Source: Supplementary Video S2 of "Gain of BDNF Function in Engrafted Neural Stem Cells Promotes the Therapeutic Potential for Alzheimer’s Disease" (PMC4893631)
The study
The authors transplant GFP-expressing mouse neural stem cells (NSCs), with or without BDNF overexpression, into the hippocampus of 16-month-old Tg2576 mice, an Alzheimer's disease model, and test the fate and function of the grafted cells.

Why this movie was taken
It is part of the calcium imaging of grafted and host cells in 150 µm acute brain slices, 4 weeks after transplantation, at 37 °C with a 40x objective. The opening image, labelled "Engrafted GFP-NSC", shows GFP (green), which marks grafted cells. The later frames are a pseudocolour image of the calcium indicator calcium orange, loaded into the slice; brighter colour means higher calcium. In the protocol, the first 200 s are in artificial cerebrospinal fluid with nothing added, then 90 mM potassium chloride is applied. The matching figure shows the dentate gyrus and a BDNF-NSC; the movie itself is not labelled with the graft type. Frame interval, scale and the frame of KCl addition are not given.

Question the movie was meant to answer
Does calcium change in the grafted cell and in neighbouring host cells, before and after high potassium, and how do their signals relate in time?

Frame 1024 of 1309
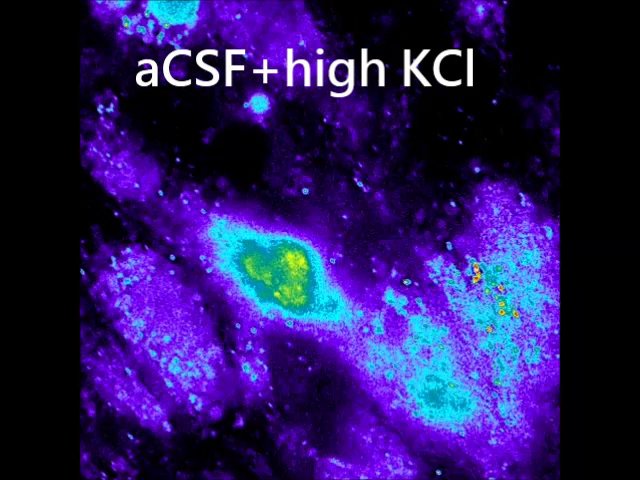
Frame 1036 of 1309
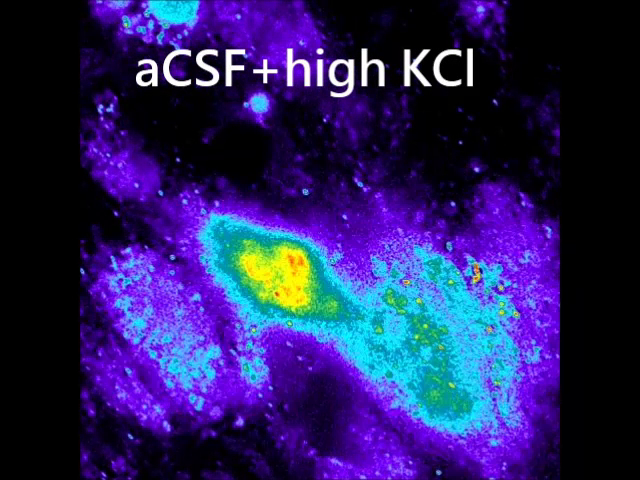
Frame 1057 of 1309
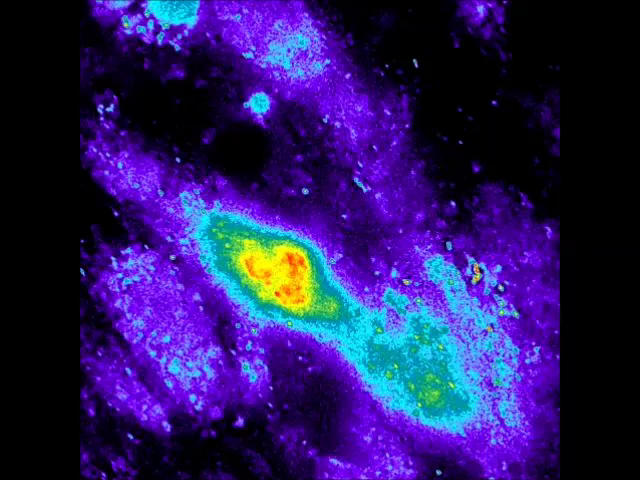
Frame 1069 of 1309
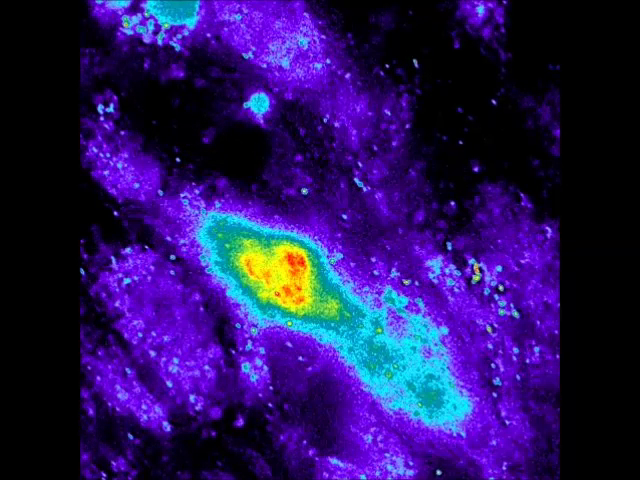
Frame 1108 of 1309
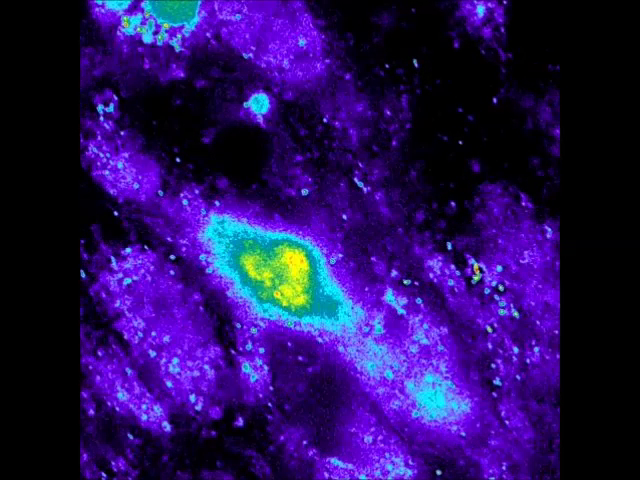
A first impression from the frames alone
The graft's swelling is calcium-uncoupled from its own soma and tracks host cell 2. Frames: in the second episode the soma and the near part of the connecting process are very bright (1141–1156) while the swelling stays at rest, with a clear stop along the process. The swelling brightens only when cell 2 does (1183–1207), and in the first episode it rises and falls with cell 2 while the soma holds. GFP appears continuous between soma and swelling. Inference: either cell 2 overlaps the swelling in depth, or the swelling belongs to another cell, or the graft has a real calcium compartment receiving local input from cell 2. The last would be the most interesting, because it would mark a contact site.

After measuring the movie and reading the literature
Graft cell's far tip flashes with overlapping neighbour
In one transplanted cell, the far swelling brightened with a neighbouring host cell and not with its own cell body, most likely because the host cell lies over or under it in an image that cannot separate depths.

What cannot be tested comes first: one grafted cell was filmed, without depth, so whether host cell 2 lies over its swelling is inferred.

What is seen is firm for this cell. After potassium, the far swelling brightened with host cell 2 in 2 of 2 episodes, and again at the last frame. In the one clear opportunity, frames 1135-1177, the soma rose to 1.97 of rest while the swelling stayed at 1.10, its value just before. The same region reached 2.04 later, so it could have shown a rise. The swelling's correlation with cell 2 (0.89) beat all 56 time-shifted controls; with the soma it was about zero. The first reader's "clear stop" is really a gradient along the process, and in episode 1 the soma also rises, but later.

The likely cause is optical. The microscope is a DeltaVision system with no depth series described. The authors' outline has cell 2 stopping at the graft process, with dashed lines resuming beyond it. The resting dye body is wider than the GFP swelling. A GFP-poor strip beside the swelling has almost the same time course (0.96), and in early episode 1 changes more than the swelling does. Cell 2's light is therefore present where graft GFP is nearly absent, and the simplest reading is that it also crosses the swelling. I give this about 70%.

Some measurements go against a pure overlap. The swelling-to-strip ratio moves from 0.79-0.98 in episode 1 to as much as 1.26 in episode 2, and the swelling shares signal with the graft neck beyond the strip (partial 0.65). The graft's own rise, still moving down the process, may add to the swelling late (about 20%). A private compartment driven by contact is about 5%; no blocker, marker or depth section on this cell supports it. Fig. 4 shows synaptic markers on other grafted cells.

The paper reports overlapping graft and host peaks and plots one graft trace, from the connecting process. It never compares swelling with soma. My estimate of that measuring point carries soma signal (0.76) and some shared with cell 2 (0.40), so some published overlap could be contamination (inference).

Contamination by overlapping cells is well described, and soma-process dissociation is known in astrocytes and in some dendrites. What is left as new is small: a caution about this one trace.

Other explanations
1. Late arrival of the graft's own calcium rise in the swelling in episode 2, added to overlap (about 20%). For: ratio rise to 1.26-1.52 in episode 2; mid process climbs from about 1.6 to 2.9 at 1183-1207; partial r with neck 0.65. Against: swelling onset falls with cell 2 (1186 and 1183) after a flat spell of about 50 file frames; in episode 1 it leads the soma by about 18 file frames.

2. A graft compartment driven by cell 2 at a contact (about 5%). For: zero lag; GFP present. Against: no GFP-shaped step in episode 1. Needed and absent: z-section, synaptic marker on this cell, receptor or gap-junction block. Fig. 4 shows synaptic markers on other grafted cells at 8 weeks, not on this cell.

3. The swelling is another GFP-positive cell (about 4%). For: faint neck. Against: with gain, GFP looks continuous; one projection cannot exclude it.

4. Display, drift or splice artefact (about 1%). Against: opposite changes in the same frames, field swing removed.

Separate and mechanism-untested: in episode 2 the upper-left process rises by 1126-1132, before the soma at 1135, and the rise fades before the swelling. Attenuation along the process would do this; so would little responsive dye in the swelling.

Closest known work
Nearest: PMC4893631 (source, opened). Same cell and recording; reports temporal overlap. Left over: the swelling/soma mismatch, which overlap probably explains.

PMC5823956 (FISSA, passages opened): out-of-focus light from neuropil and other cells, including an overlapping soma, contaminates an ROI; demixed with NMF. Same mechanism as I favour; differs in being in vivo two-photon, not a graft.

PMC11649242 (passages opened): astrocyte calcium can stay in arbor domains without the soma, spreading past about 23% of domains. Same dissociation within a cell; differs in identified astrocytes in vivo, no graft.

PMC8979587 (passages opened): back-propagating spikes fail to evoke calcium influx in some dendritic branches of layer 2/3 pyramidal cells. A neuronal parallel for a soma signal missing from a branch; no graft or host partner.

PMC4602088 (passages opened): SVZ progenitors dye-couple with astrocytes (91.0%) and microglia (71.9%) in co-culture. A possible coupling route; no calcium at a graft swelling.

Eight searches returned no report of a graft swelling tracking a host cell; absence from this search is not proof of absence.

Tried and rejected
Saturation at the swelling: rejected (2.04 at 1210). Field-wide brightness swing: real (0.80-1.16), removed; result stands. Misregistration: best GFP-dye shift about 2 px, but peak correlation only 0.16, so alignment is approximate. Chance correlation: rejected for cell 2, 0 of 56 shifts. Fixed-share unmixing: failed; regression weights differ between episodes, and NMF (6, 7 components) merged the distal body with cell 5 and gave no stable swelling source. Strict constant-overlap model: not met, the ratio shifts between episodes. LUT-free count: too near ceiling. Blur alone from swelling to strip: rejected for episode 1, strip brighter in change than swelling; the lower-left strip (r not needed for the argument, smaller rise) could be blur. Movie S1: no calcium.

